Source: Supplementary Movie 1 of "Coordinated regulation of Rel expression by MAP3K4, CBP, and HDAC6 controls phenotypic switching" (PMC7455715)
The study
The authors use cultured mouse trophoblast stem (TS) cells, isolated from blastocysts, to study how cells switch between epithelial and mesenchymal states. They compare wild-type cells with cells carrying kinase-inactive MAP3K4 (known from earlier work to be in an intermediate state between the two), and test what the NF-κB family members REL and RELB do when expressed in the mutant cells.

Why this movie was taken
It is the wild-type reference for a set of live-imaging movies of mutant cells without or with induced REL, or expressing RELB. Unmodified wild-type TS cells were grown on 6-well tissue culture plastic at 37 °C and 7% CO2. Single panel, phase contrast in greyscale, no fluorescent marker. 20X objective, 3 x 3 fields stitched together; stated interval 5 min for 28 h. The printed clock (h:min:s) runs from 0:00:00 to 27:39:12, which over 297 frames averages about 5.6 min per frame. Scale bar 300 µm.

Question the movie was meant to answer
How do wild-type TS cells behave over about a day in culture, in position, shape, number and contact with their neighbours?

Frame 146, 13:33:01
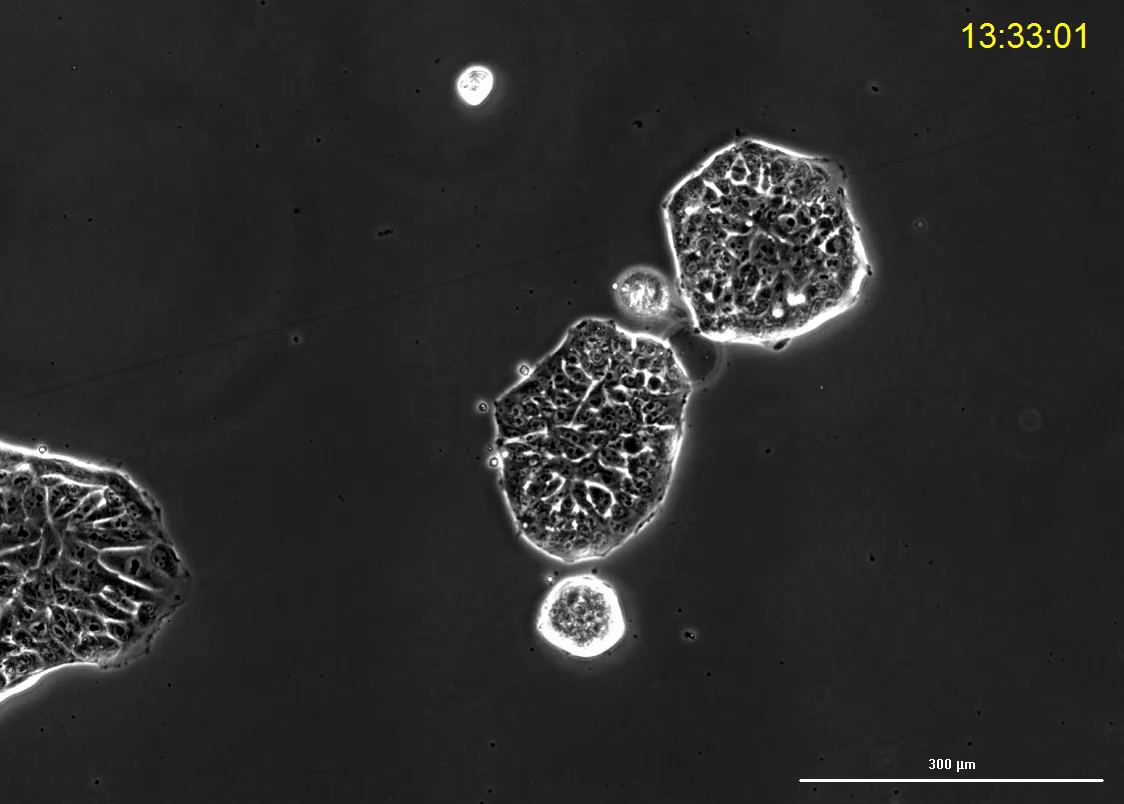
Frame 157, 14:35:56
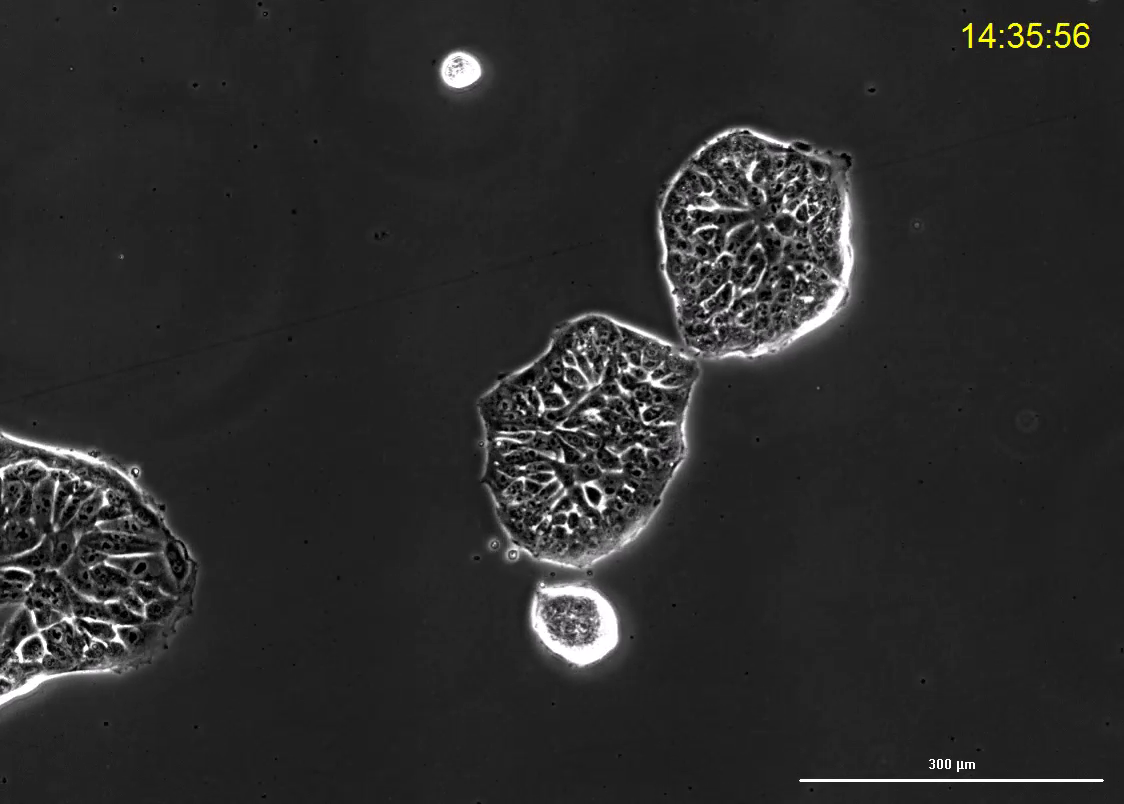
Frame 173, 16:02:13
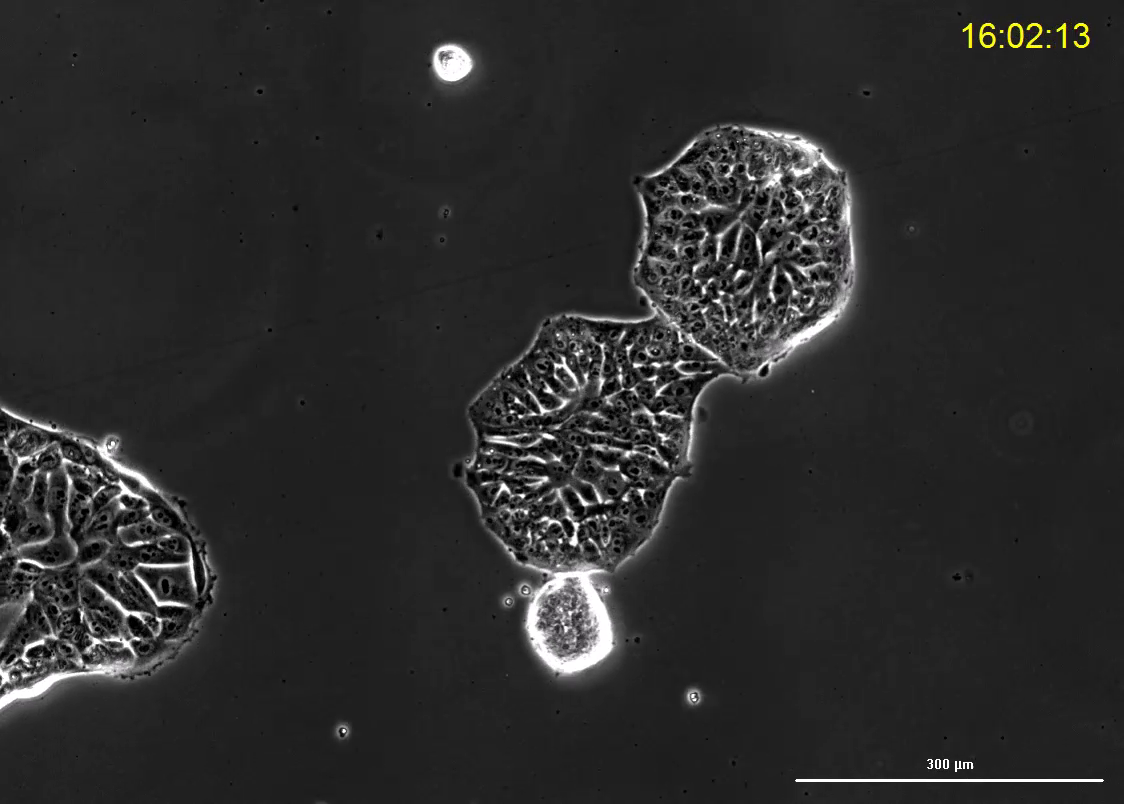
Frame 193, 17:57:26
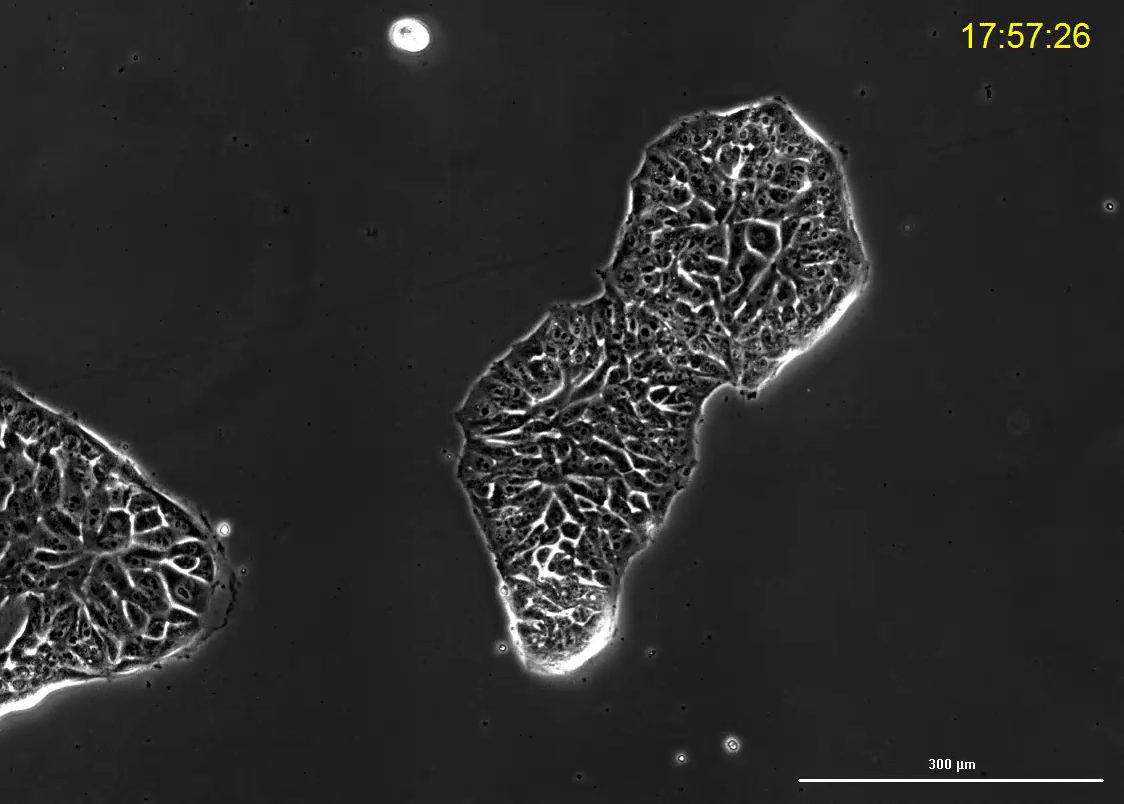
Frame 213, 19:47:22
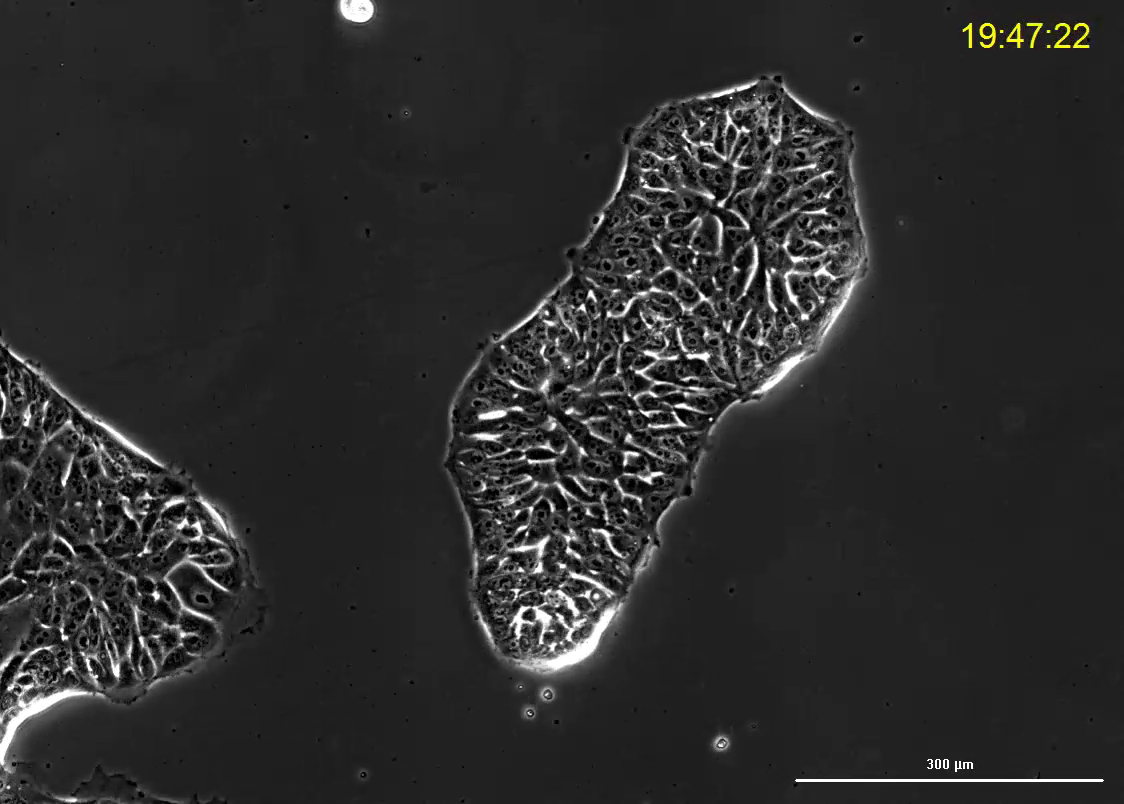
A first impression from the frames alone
A tall cluster flattens mainly after touching a spread sheet, beginning at the contact side. Frames: early points on the cluster withdraw. It touches at about 15:16, the seam fades from about 16:42, and clefts and cell outlines open from the contact side while the far and one outer side stay bright and tall until about 20:05-21:26. This spatial order is not predicted by independent slow adhesion, which should flatten the whole margin. Inference: tension or a signal through new junctions may trigger spreading from the contact side. The cluster was already enlarging slowly before contact, and there is only one example.

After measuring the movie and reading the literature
Domed colony flattens after contact; one flattened alone
One domed clump of mouse trophoblast stem cells began to lose its bright, tall rim just as it joined a flat neighbour, but another clump in the same field flattened in much the same direction while still alone, so the movie cannot show that contact is the cause.

What is missing comes first. Whether contact causes flattening cannot be tested here: there is one wild-type event, no size-matched isolated cluster, and no measure of height.

In that one event (1 of 1), the timing is real. The bright phase halo, a rough sign of a tall edge, stayed near 0.31-0.35 of the cluster until frame 169, then fell to 0.14 by frames 185-189. The fitted onset is frame 170 (168.5-172), as a broad junction forms. My outline method changes at frame 168, so the exact onset is less sure than the interval suggests. Background, sharpness of other colonies and a small isolated cluster did not change with it, so a global focus or lamp shift is unlikely.

The claim of spreading triggered by contact fails on area. Growth was 0.114 per hour before and 0.101 then 0.122 after; the fastest spreading came about seven hours earlier, while alone.

The claim that it begins at the contact side is only partly upheld. The touching edge dims first, partly because a free edge becomes a junction. Then the free lower-left (frame 178) fades before the upper right next to the contact (183); lower right lasts to 219. Upper left had thinned beforehand, the near interior was already clearer, and clefts first opened near the middle.

The upper colony in the same field, still isolated, flattened between about frames 97 and 120 with a similar order. It is larger, and its fall was half as steep, so it weakens the contact idea without excluding it.

Across Movies 1 and 3, brightness fell after contact in 2 of 2 domed clusters and without contact in 1 of 3 isolated ones. The second contact is in REL-expressing mutant cells, and its dimming was slow and incomplete. The tiny wild-type isolated cluster and the isolated REL cluster stayed bright. These counts lean slightly toward contact but are far too few, and the genotypes differ.

The source paper uses the movie for motility. Figs 3 and 4 and Supplementary Fig. 2 show static colonies, none joining. Domed and flattened TS colonies with intermediates are already described, and colliding sheets are known to change flow at the boundary. What is left as new is the close timing in one cluster.

I judge coincidence of an ongoing dome-to-flat change with contact more likely (about 60%) than a contact effect on height (about 35%).

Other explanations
1. Contact triggers or hastens the loss of height (about 35%). For: the four points listed against the best explanation. Against: U flattened alone; area growth did not change; edges not ordered simply by distance from the junction; Movie 3 dimming was slow and incomplete; one wild-type event. Missing tests, which cannot be run here: size-matched isolated and touching clusters, junction cutting, true height.
2. Optical cause only (about 5%). Global focus or lamp change came out negative. A local effect is real at the top edge, and a shared tilt, flow or optical bias could give the same left-to-right order in C and U; not tested. Against: free left edges also dim and cell outlines open inside.
3. Cell loss or death: none conspicuous in the close-ups, not counted.

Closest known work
Nearest opened: PMC13586697 (passages read), which cites earlier work grouping mouse TS colonies from compact dome-shaped (Type 1) to flattened with a multilayered cluster (Type 4), Types 2-3 between, Type 1 predominant after passaging by time-lapse. Same: domed and flat forms in ordinary TS culture. Differs: no colony contact in the passages read; the cited original was not opened. Left as new: only the close timing of flattening with joining, in one cluster.
PMC9276766 (passages read): colliding epithelial monolayers fuse and flow near the boundary reverses soon after. Same: contact changes motion from the boundary. Differs: flat sheets, no dome.
PMC4266671 (passages read): single melanoma cells flatten as they intercalate into an endothelial monolayer. Differs: single cells, unlike partner.
PMC4110749 (passages read): contact aids hESC survival and division, not flattening.
PMC12442610, PMC11908352 (abstracts only): spheroid wetting of a substrate. PMC7387529 (abstract only): spheroid fusion.

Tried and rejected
Whole-field segmentation merged neighbours; replaced by local crops. A check returned nothing and was rerun smaller. A 16-px rim was confused by the soft outer halo, and ray widths failed in some sectors (U bottom-right read 0 where the edge is bright); the 30-px sector measure is used for order. Rejected: faster spreading on contact; clefts opening first at the contact; global focus or lamp change. My first draft used the Movie 3 contact as evidence against a contact effect. Measured, the largest thick bright blob in its crop fell from 3,557 px (frames 81-90) to 2,151 (141-150) and 826 (291-297), while bright pixels in an isolated cluster's crop rose from 3,901 to about 6,000, so it now counts weakly for contact; that crop includes host-sheet brightness. Stage drift was not measured separately.

